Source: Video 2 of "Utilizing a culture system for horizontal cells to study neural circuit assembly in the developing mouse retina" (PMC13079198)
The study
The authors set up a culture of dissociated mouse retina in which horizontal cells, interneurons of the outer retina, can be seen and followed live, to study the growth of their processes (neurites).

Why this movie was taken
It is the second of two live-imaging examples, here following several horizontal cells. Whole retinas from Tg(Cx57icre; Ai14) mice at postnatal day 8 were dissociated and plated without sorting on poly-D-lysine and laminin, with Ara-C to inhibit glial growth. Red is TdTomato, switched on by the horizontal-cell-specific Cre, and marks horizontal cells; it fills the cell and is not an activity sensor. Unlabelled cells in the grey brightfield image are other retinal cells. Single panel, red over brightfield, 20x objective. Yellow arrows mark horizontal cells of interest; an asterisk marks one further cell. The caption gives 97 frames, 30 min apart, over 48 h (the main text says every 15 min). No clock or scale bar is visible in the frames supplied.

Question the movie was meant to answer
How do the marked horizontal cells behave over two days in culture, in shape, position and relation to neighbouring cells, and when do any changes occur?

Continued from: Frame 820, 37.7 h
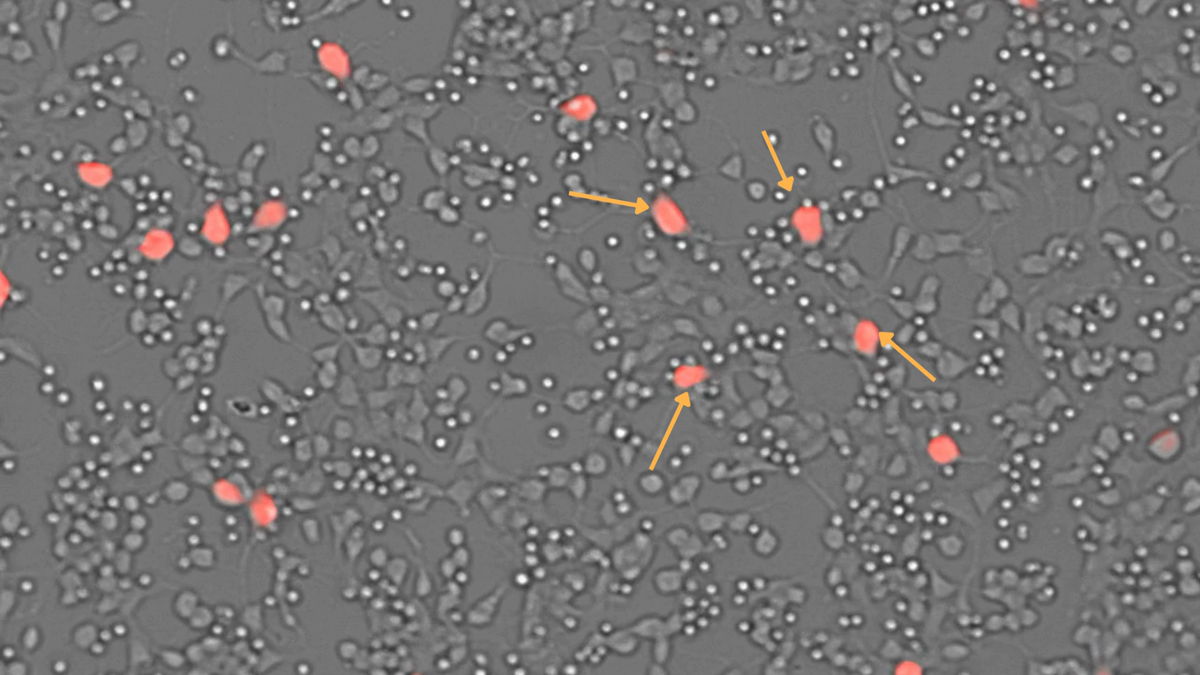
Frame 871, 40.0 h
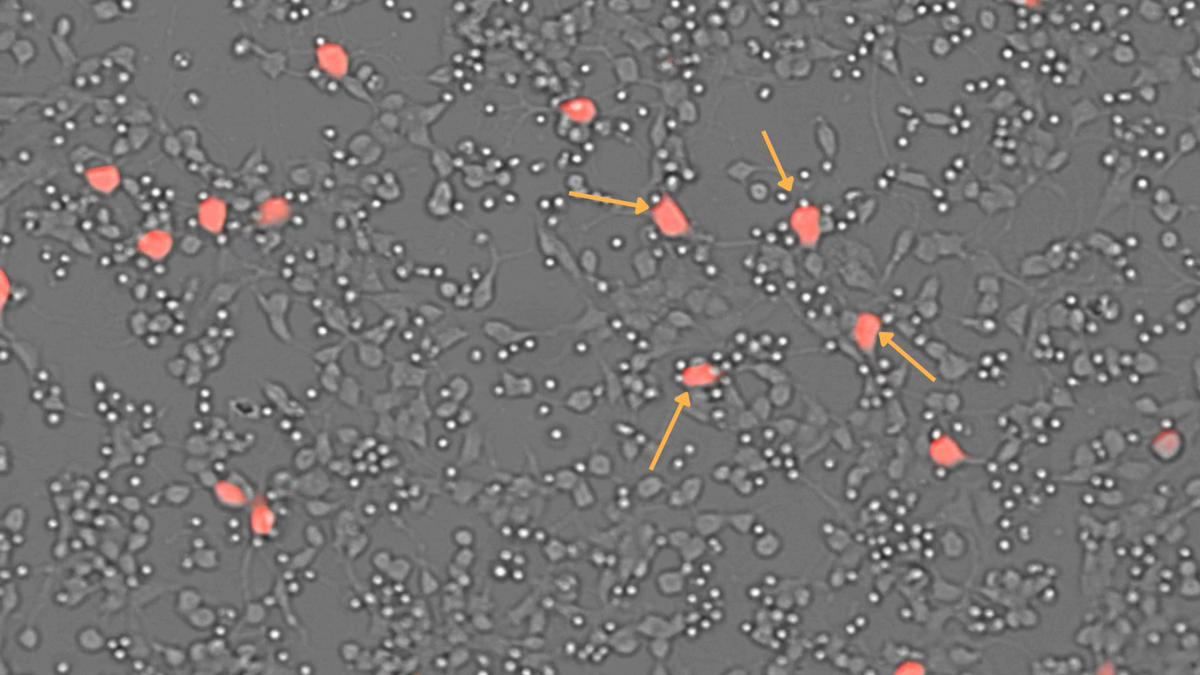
The surviving horizontal cells keep repositioning their somata, with no clear loss over this interval. The clearest mover is one of the lower-left pair, the cell that had been stationary. Over about 2 h its bright body narrows and shifts roughly half a soma width away from its partner, toward fine processes already visible beyond it in brightfield, while a dim TdTomato-filled rear stays at the partner's tip. The cell bodies therefore separate although the contact persists, which suggests that pull along a process, rather than attraction to a neighbour, governs this movement.

In the left-hand group, the middle cell advances again. Its rear moves more than its front, so its point is absorbed into a blunter soma, as expected if rear contraction completes a translocation step. The lowest arrowed cell slides sideways by somewhat less than half a soma width, while the unarrowed cell beyond the rightmost arrowed one draws its soma to a point at the base of a process.

The other arrowed cells barely move, so translocation remains unsynchronised between cells.

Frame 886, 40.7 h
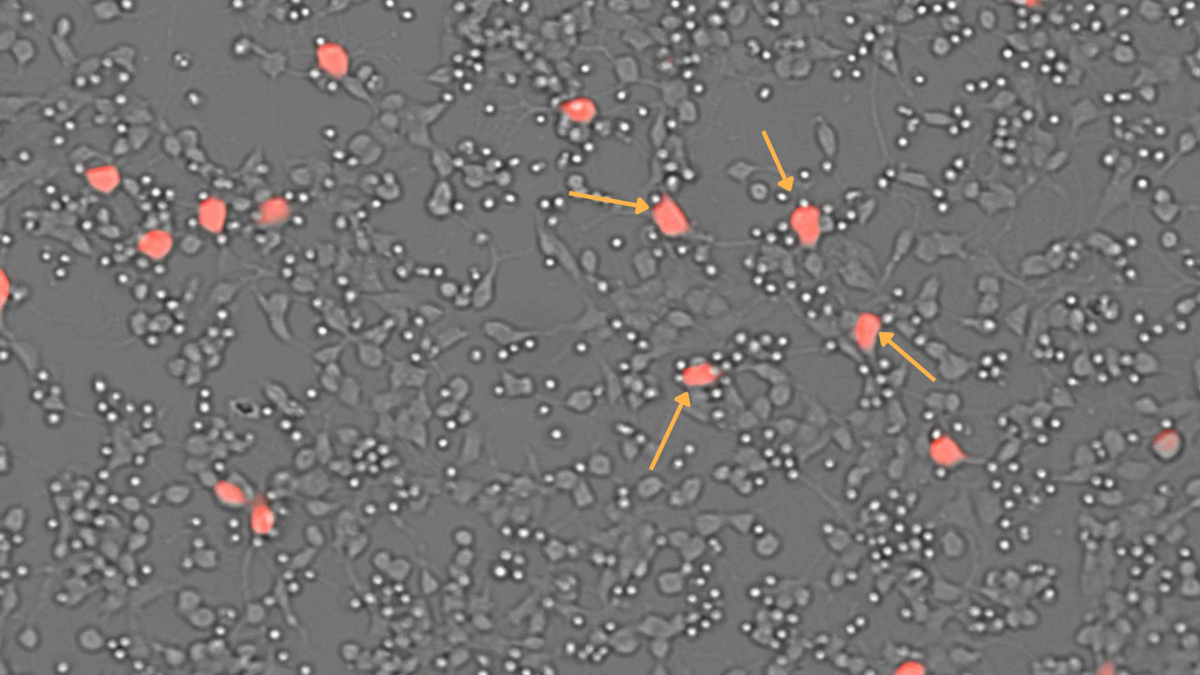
No new behaviour of the horizontal cells can be read between 40.0 and 40.7 h, because the movie holds a single image here. The stillness of horizontal cells, flat neighbours and refractile bodies alike is therefore not a pause in migration, and survival over this step is simply untested.

The held view does show the arrangement reached so far. All four arrowed somata, the lower-left pair and the left-hand group are intact. One of the upper arrowed cells tapers toward a fine brightfield process that runs toward the next arrowed cell. The process could belong to either cell: TdTomato does not visibly fill it, and contact cannot be established.

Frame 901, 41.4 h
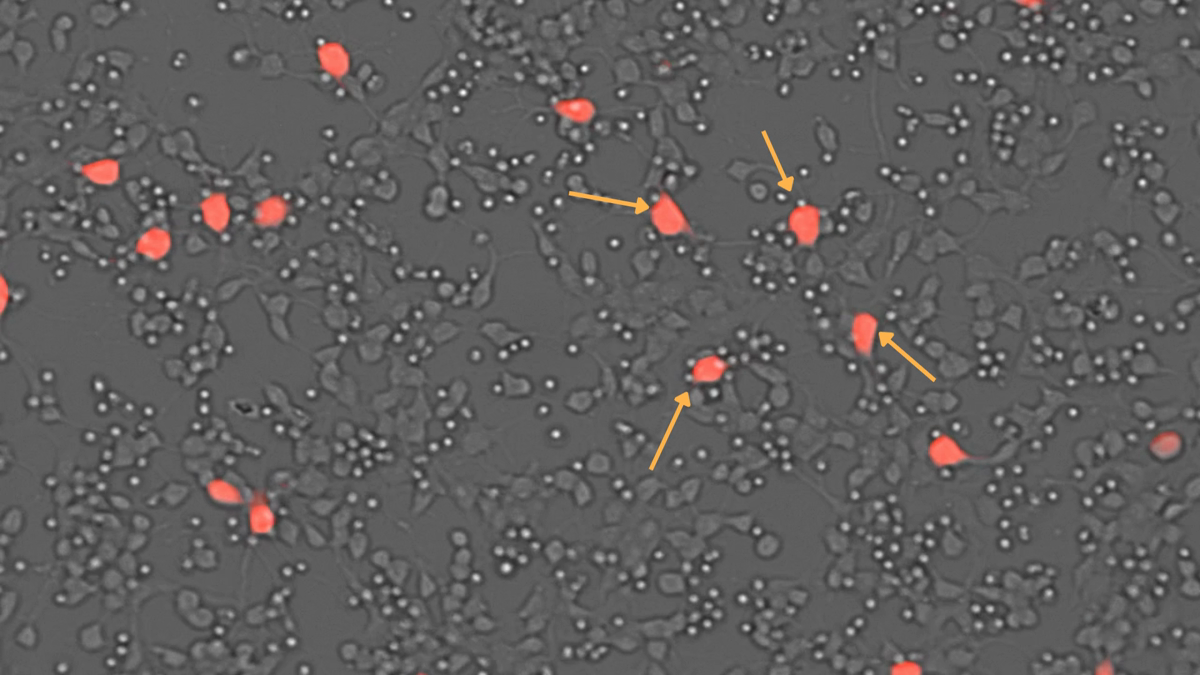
Horizontal cells move and reshape along processes, and none is lost. The outermost cell of the left-hand group draws its soma into a point on its outer side over 40.8-41.4 h and edges away from its neighbours. The unarrowed cell near the top centre also sharpens to a point. The lowest arrowed cell shifts about a third of a soma width and changes from flattened to a tilted, fuller oval, consistent with its rear catching up after a forward step.

TdTomato now extends as a thin tail from the unarrowed cell beyond the rightmost arrowed one, into the process seen earlier in brightfield. That makes the process very probably its own neurite. The upper arrowed cell's taper likewise reaches further toward the process between the two. Brightfield dims as TdTomato strengthens in every cell measured, including the round, process-free one at the far right, so improved contrast may explain part of this filling.

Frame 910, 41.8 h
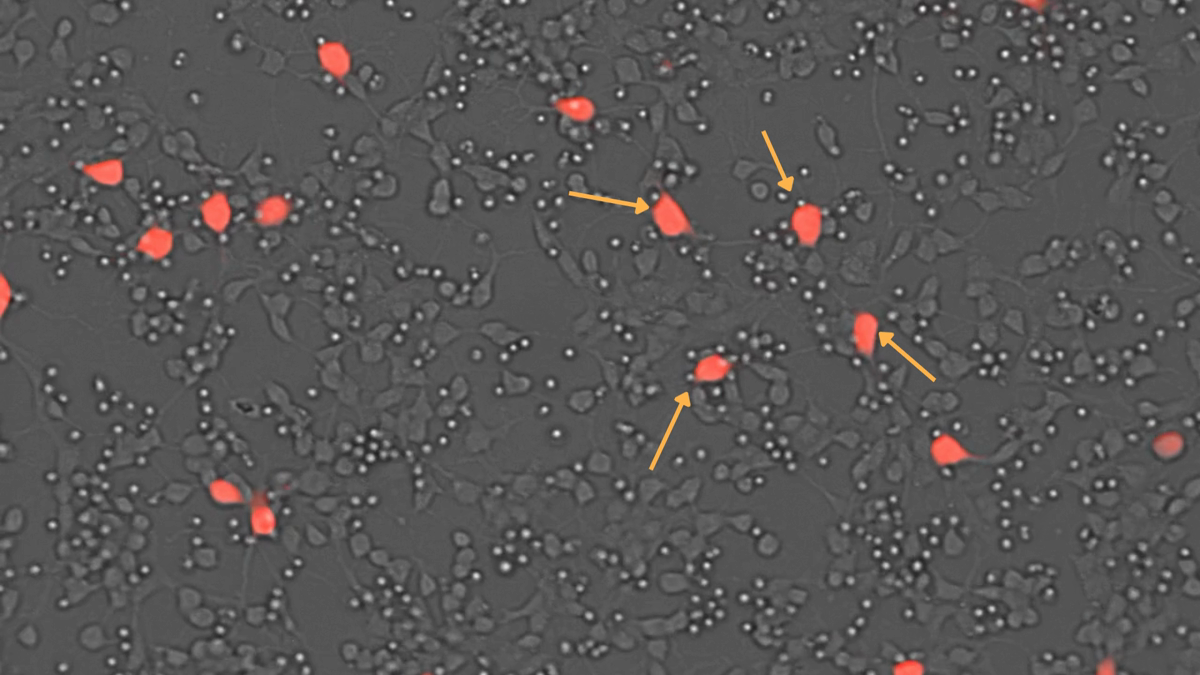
The horizontal cells mostly hold position over this short step, with no loss, and the clearest changes are small ones in the left-hand group. The outermost cell's taper lengthens and sharpens while its tip stays put and its rear barely moves, continuing the polarisation begun at 40.8 h. The lower cell of the group goes from rounded to angular, with a faint TdTomato-filled point on its upper side. Faint TdTomato also appears along the fine process below the cell to its right, which suggests the process belongs to that cell.

Fine fibres now also stand out across open substrate among unlabelled cells, so sharper focus near the laminin surface probably reveals existing processes rather than sudden outgrowth.

The four arrowed cells and the lower-left pair keep their shapes and spacing. The lowest arrowed cell has slowed after its last shift, consistent with stop-start translocation.

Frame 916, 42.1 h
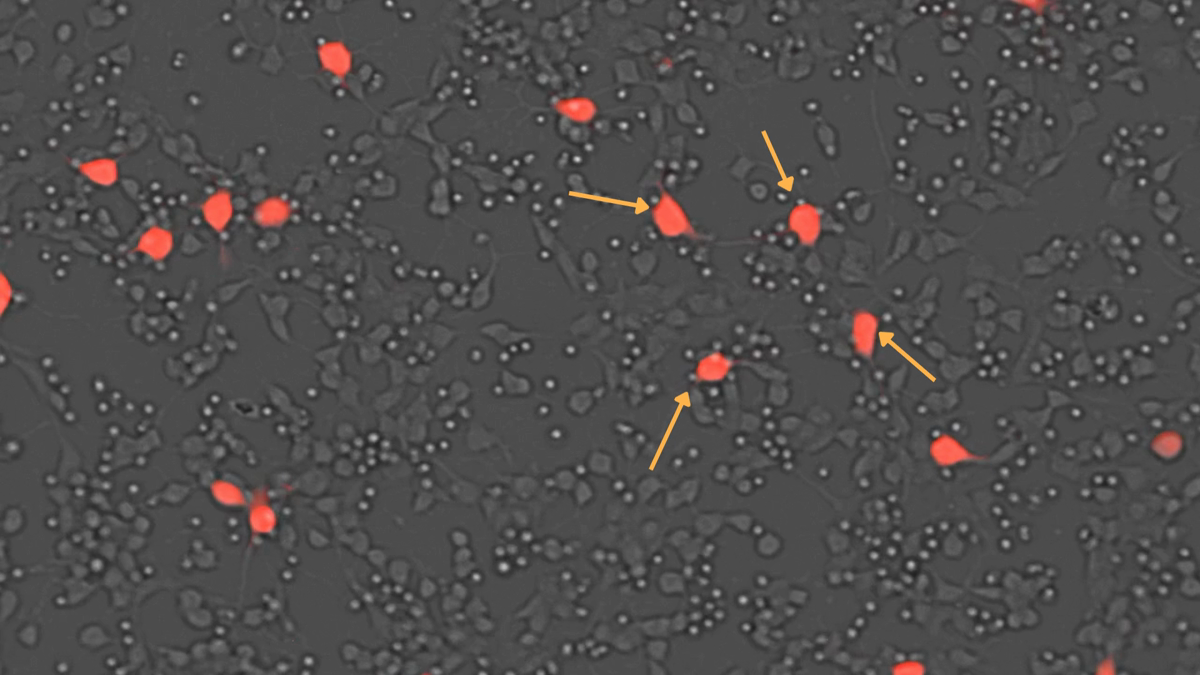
The horizontal cells extend the polarity they have already set up, and none is lost. In the left-hand group, the outermost cell's rear now moves forward by a small fraction of a soma width behind its tapered outer end. Thin TdTomato-filled fibres show beyond that tip and at the upper rear. Process first and rear second again fits stop-start translocation.

The lower cell of that group narrows on its outer side into a short TdTomato-filled tail, a likelier neurite than the faint upper point I noted before. The process below the cell to its right is also more strongly filled. In the lower-left pair, the lower cell rounds at its leading end, and TdTomato now enters the process beyond it, so that process is probably its own.

The four arrowed cells hold position, though the lowest becomes rounder. Because brightfield dims again as TdTomato strengthens, these fibres are probably existing neurites becoming visible rather than new outgrowth.

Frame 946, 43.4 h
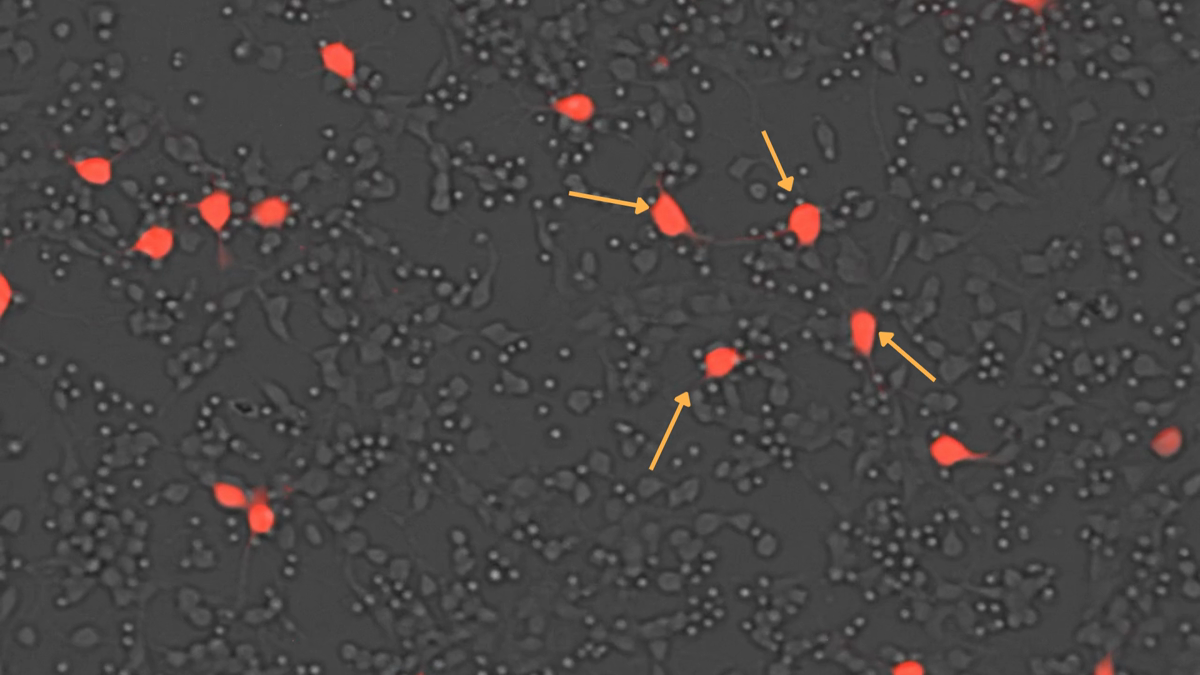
The horizontal cells are taking further short steps along established processes, and none is lost. The lowest arrowed cell moves about a quarter of a soma width toward a thin TdTomato-filled fibre already present ahead of it. Its soma is still rounded at 42.8 h, then points into that fibre by 43.2 h, which makes the fibre probably its leading neurite and favours translocation over passive pulling. The outermost cell of the left-hand group also edges outward, and the unarrowed cell nearest the top left draws to a point on its lower side.

Faint TdTomato now traces almost the whole process between the two upper arrowed cells. Because label lies at both ends, with a weaker middle, this could be one neurite or two that meet, and a synapse cannot be inferred. The rightmost arrowed cell shows a thin tail below its tapered soma.

Brightfield is dimmer again, so these fibres probably became easier to see rather than newly grown. Nothing clearly changes after 43.2 h.

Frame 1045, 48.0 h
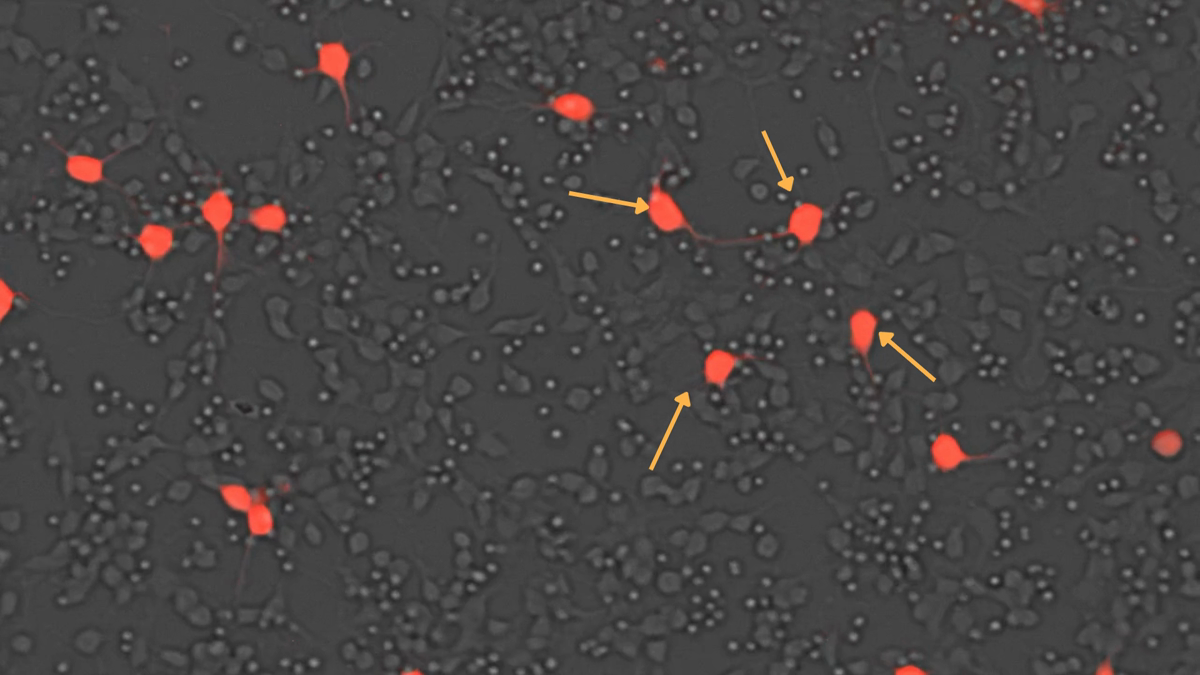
The surviving horizontal cells end the movie with clear neurites, and none is lost. The unarrowed cell nearest the top left makes the strongest gain: its pointed lower side becomes a TdTomato-filled process about one and a third soma lengths long, most distinct after 46.5 h. Since brightfield is no dimmer at the end than at 43.4 h, contrast alone does not explain this; real growth or thickening is likely, though focus may contribute. Gains are not general: the rightmost arrowed cell's tail lengthens until about 46 h, then shortens or fades.

In the left-hand group, the outermost cell shifts outward and blunts by 44.2 h, then shows several thin processes, so it is becoming multipolar. The middle cell's process carries a fan-shaped flare, perhaps a stalled growth cone, which narrows by 48.0 h as label reaches beyond it. A thin labelled strand also joins this cell to the lower one from about 45 h.

The process between the two upper arrowed cells is now continuous, and a thicker base on the left cell suggests its origin, without proving a synapse.

The lowest arrowed cell rounds and stalls, so its last step was not sustained translocation. The bodies of the lower-left pair, already in contact, now lie flush.

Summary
Horizontal cells stripped of their arbors by dissociation attach to laminin, and the survivors polarise, rebuild a few neurites and shift their somata. The 27 TdTomato-filled cells begin round and bare. Early adhesion is slow: some somata become angular by 2.5-6 h, while fine brightfield processes meet some of them from about 4.9 h. Loss dominates until about 31 h, when 11 of the 27 have gone. Most, including the asterisked one (gone by 10.8 h), turn patchy, round up and then lose their label abruptly, sometimes leaving remnants, which suggests apoptosis ending in rupture; some may instead have lifted out of focus, as the authors describe for a cell in their companion movie. From about 19 h, survivors increasingly taper toward processes and move in stop-start steps; process first, taper next, soma last suggests pulling along a leading neurite, although some steps stall. No clear loss occurs after 31.4 h. By 48.0 h, TdTomato shows neurites on most survivors, over one soma length on unconnected cells, and a longer process joins the two upper arrowed cells. TdTomato dips by about half to 7.6 h and then climbs about sixfold by 40 h across cells that live and grow, so brightness does not report a single cell's health. Falling brightfield makes some outgrowth after 40.7 h look later and more sudden than it was.

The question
The movie answers this partly. Shape is clearest: round, bare somata at 0.0 h become oval or angular by 12.8 h, tapered by 37.7 h and neurite-bearing by 48.0 h. Position varies: the lowest arrowed cell travels about three soma widths after 12.8 h, the upper left one nearly two, and the other two about half or less. All four arrowed cells survive; the asterisked cell probably dies. Neighbour relations are less clear: 48.0 h shows a continuous link between the upper arrowed cells, and the lower-left pair touches from about 35.9 h, but no synapse can be inferred. Neurite onset is uncertain because thin processes escape TdTomato. The timing is uncertain too: the stated intervals conflict, and the file holds 117 distinct images rather than 97, so all times assume that 48 h are spread evenly over it.

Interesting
First, the process joining the upper arrowed cells may be a towed neurite. It leaves the rear of the left cell, which moved the opposite way as their spacing grew by about a soma width after 25 h. Confidence is moderate to low; sparse two-colour labelling with membrane reporters would show ownership, and blocking myosin II would test whether movement is required.

Second, when horizontal cells lay close together, one often died while its partner survived: the initial adjacent pair (if truly lost), the asterisked pair, a touching pair and the bridged pair. This could reflect competition or simply chance. Confidence is low, since isolated cells also died and the lower-left pair survived contact for about 12 h; compare death rates by neighbour distance across many fields, with a live caspase reporter.

Third, survivors polarise unequally: at 48.0 h the dim cell at the far right is round and lacks a visible neurite. It could be failing, immature or poorly attached. Confidence is low; longer imaging with viability and adhesion markers would distinguish these.

